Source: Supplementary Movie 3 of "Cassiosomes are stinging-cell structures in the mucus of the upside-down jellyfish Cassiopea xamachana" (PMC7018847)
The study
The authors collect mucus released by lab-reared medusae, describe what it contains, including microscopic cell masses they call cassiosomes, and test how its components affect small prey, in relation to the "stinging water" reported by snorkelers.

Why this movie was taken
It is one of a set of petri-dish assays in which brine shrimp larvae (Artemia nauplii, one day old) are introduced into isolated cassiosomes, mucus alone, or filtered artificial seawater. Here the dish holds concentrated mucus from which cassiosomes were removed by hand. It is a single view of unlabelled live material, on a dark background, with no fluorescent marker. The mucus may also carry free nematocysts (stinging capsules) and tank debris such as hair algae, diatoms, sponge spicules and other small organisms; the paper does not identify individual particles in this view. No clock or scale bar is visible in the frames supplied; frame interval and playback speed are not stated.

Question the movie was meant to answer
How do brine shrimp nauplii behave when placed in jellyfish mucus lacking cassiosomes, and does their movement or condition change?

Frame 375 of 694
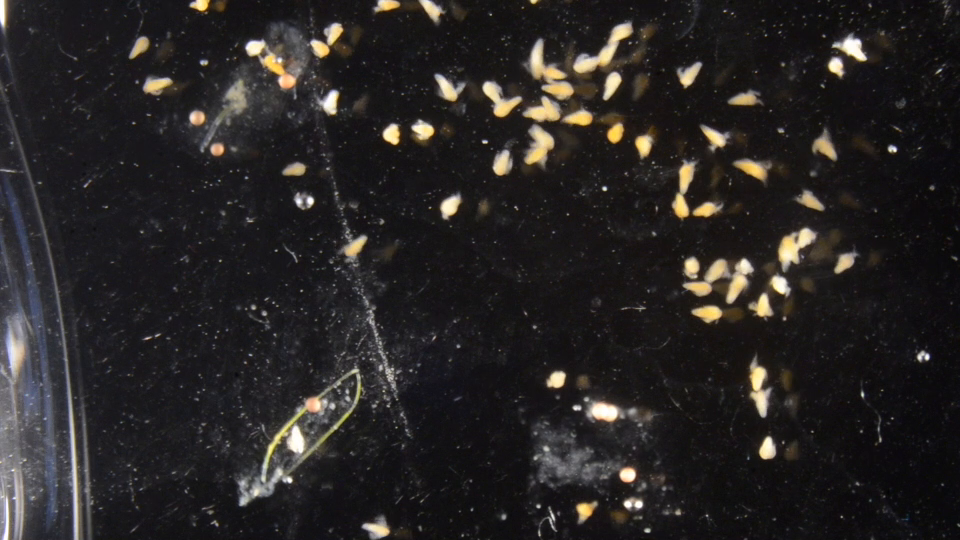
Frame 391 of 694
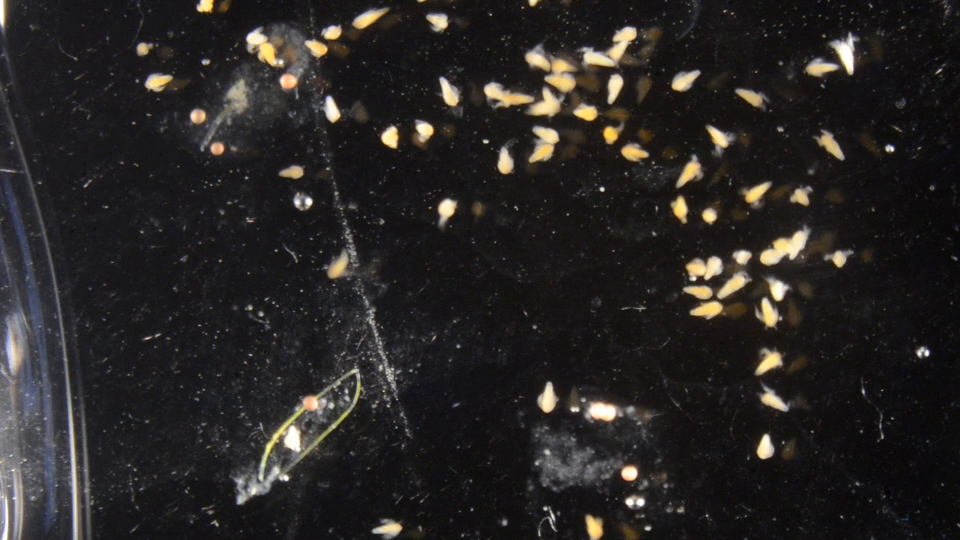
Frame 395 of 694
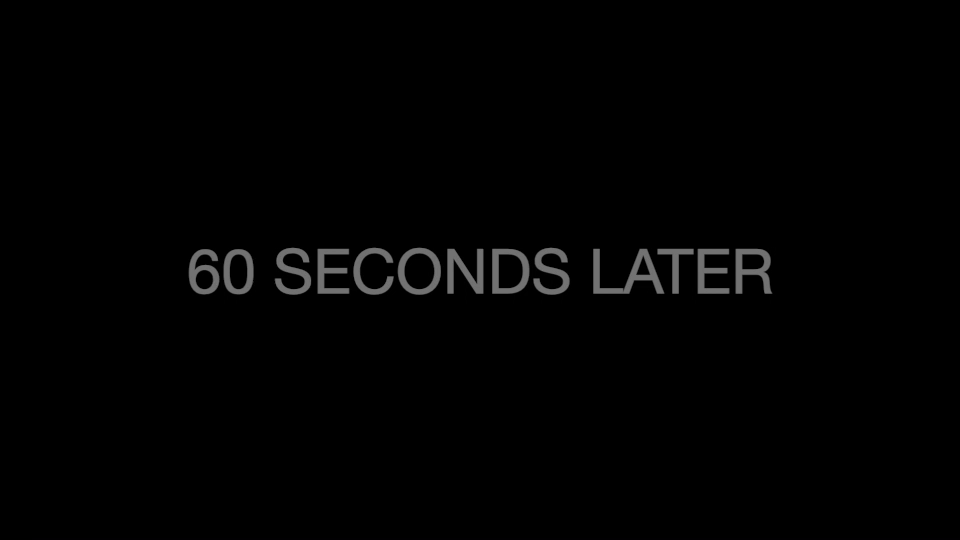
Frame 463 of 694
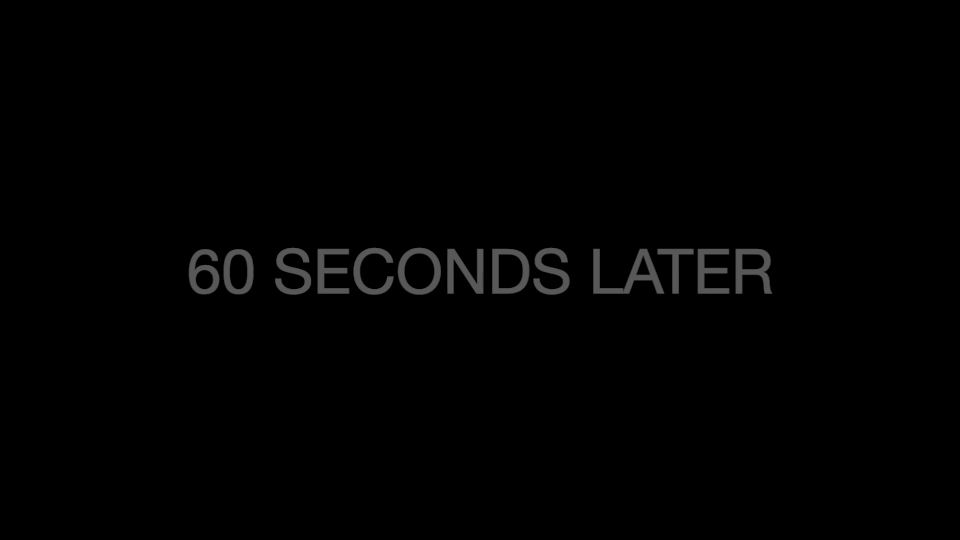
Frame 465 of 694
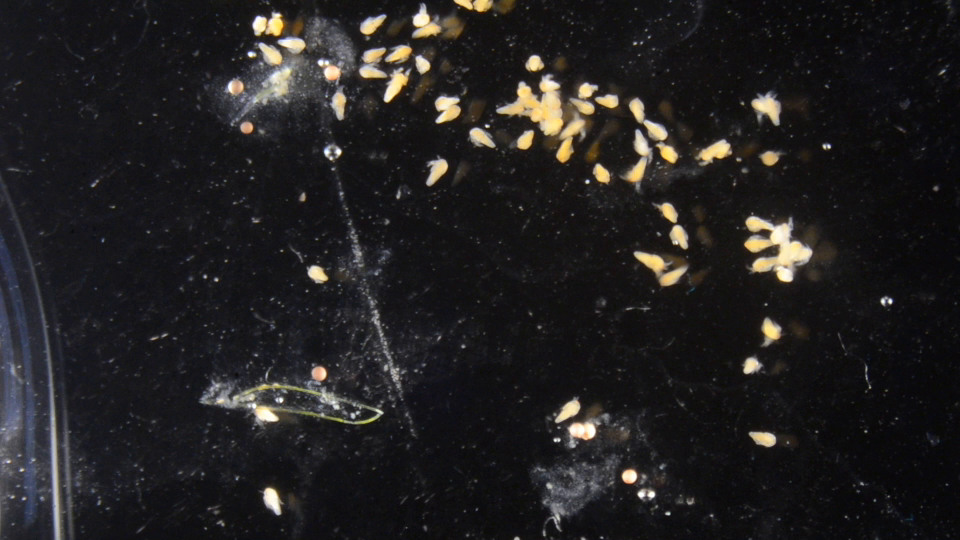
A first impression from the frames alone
During the unseen minute the displaced mucus clumps, sliver and bubbles shift and turn back toward their pre-delivery arrangement. Seen: before the title the delivery pulses had moved and rotated these objects. When the view returns, the upper clump's spheres lie much closer to their frame 73 arrangement, the sliver again lies nearly crosswise with its fuzzy end on the same side, and the lower clump's sphere and bubble have turned partly back. A bubble outside the larval arc is almost at its original place. The notes treated this as unspecified slow movement; the shared direction suggests recovery. Established: mucus gels can store strain and relax slowly. Inference: the objects may sit in one continuous, mostly invisible elastic network that recoils over about a minute, and such a network would also explain larvae that beat without dispersing. Recovery is unequal (the sliver stays displaced), and a return current, falling liquid level, surface-floating objects or slight reframing could also contribute.

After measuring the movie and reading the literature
Debris in jellyfish mucus drifts partly back
After squirts of water pushed floating debris aside in jellyfish mucus, four of six independent pieces or bubbles moved back towards where they began over an unfilmed minute and two did not, so the movie hints at springiness but cannot prove it.

The decisive tests cannot be run on these files. No movie follows mucus debris through the unfilmed minute, and no seawater movie has debris with a known starting place. What follows is one dish and one gap.

Brine shrimp larvae were squirted into jellyfish mucus without cassiosomes. The squirts pushed and turned clumps, a green sliver and bubbles. The first reader saw these lie closer to their original layout after the unfilmed minute and suggested an elastic net springing back.

The return is real but uneven. The floor shifted only 4-6 px across the cut. With that removed, four of six independent units came back: the right bubble almost fully, the small right bubble and upper clump by more than half, and the left bubble by 0.41. The sphere by the sliver and the lower clump did not. Three of three bodies turned back towards their first angle: upper clump, lower clump and sliver. The six-unit test gives p of 0.01-0.02, optimistic because the pattern was chosen after viewing.

A check made on revision corrected my earlier account. The return had begun before the cut: between frames 311 and 391, nine of ten objects came closer to their original positions, and eight of ten were still heading that way at frames 365-389. After the cut movement was slower for most. That favours relaxation more than I first allowed.

Other measurements speak against one continuous net. Two of six units never returned, and four of ten objects later drifted away from their starts, while six drifted towards them. The liquid-edge line was still moving outward, about 20 px further on after the gap. In plain seawater an inert sphere moved about 80 px in its own unseen minute. In the cassiosome dish without mucus, 11 of 11 cassiosomes jumped 3-8 px at delivery and swung wholly or partly back, and well-matched floor marks moved only 0-2 px. A small, brief rebound therefore need not mean elastic mucus.

I favour patchy partial recovery of separate mucus pieces mixed with flow and larval pulling. The movement is seen; every force is inferred.

The paper does not report it: the text says larvae were unaffected, the movie description says they were trapped. The nearest opened work is recoil of markers on elastic mucus strands in cystic fibrosis pigs. What remains new is only an uneven return in Cassiopea mucus. Beads at known depths, filmed continuously in mucus, digested mucus and seawater, would decide.

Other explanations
1. ONE CONTINUOUS ELASTIC NETWORK (first reader), about 20% as main cause. For: 4 of 6 units, 3 of 3 angles, 8 of 10 pre-cut headings. Against: 2 of 6 units do not return; 4 of 10 later drift away; decay times scatter from 8 to 55 frames.

2. FLOW ALONE (return current, surface tension, meniscus, liquid level, larval stirring), about 20%. For: a seawater sphere moved about 80 px in its own minute; 11 of 11 cassiosomes without mucus swing back briefly at delivery, so a short rebound is not unique to mucus. Against: does not readily restore three angles; the cassiosome rebound is only 3-8 px and brief, against tens of px in mucus. A simple fall in level is disfavoured because the edge line kept moving the way it moved during filling.

3. UNSEEN HANDLING OR ANOTHER PULSE IN THE CUT, about 5% as main cause; cannot be excluded. Orange area fell, 16,371 to 14,257, but exposure also changed.

4. REFRAMING, under 1%: about 5 px only, no rotation.

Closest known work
NEAREST: PMC9060506 (opened, passages): in cystic fibrosis pig airways, elastic mucus strands make microdisks recoil to near their initial position; the reducing agent TCEP largely eliminates it. Same: displaced markers go back in mucus. Differs: anchored airway strands, abrupt recoil, tested chemically.
PMC5451080 (opened, passages): Chaetopterus worm mucus is elastic at scales above about 10 micrometres. Same: marine invertebrate mucus as a gel. Differs: optical-trap rheology, no squirts or prey.
PMC7018847 (opened): same movie, trapping only.
Search results only, not opened: PMC13503797, PMC8698115, PMC10826341.
LEFT AS NEW: only the partial, uneven return of debris in Cassiopea mucus, from one movie. Five searches found no report of it.

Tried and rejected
- My earlier claim that objects were almost at rest before the cut, without approaching frame 73, was wrong: see a check. At frames 265-285 they also still moved at roughly 7-25 px per 100 frames.
- My earlier reading of the cassiosome jump as a whole-image shift is not upheld: well-matched floor marks moved 0-2 px at frame 211, other patches matched poorly. Some image distortion remains possible. It counts against rebound being specific to mucus.
- Reframing as cause: rejected.
- One shared exponential decay: rejected, 8-55 frames.
- Twelve-point permutation: points are linked; replaced by six units.
- Cassiosome positions across the gap: dish moved and cassiosomes crawl; not quantified.
- Seawater sphere: near rest, about 3 px in frames 291-317; post-cut track lies beside a grid line and was not used.
- Automatic grid-line tracking failed.
- Frame rate unknown: the gap is 60 s by title, but frames were not converted to seconds.

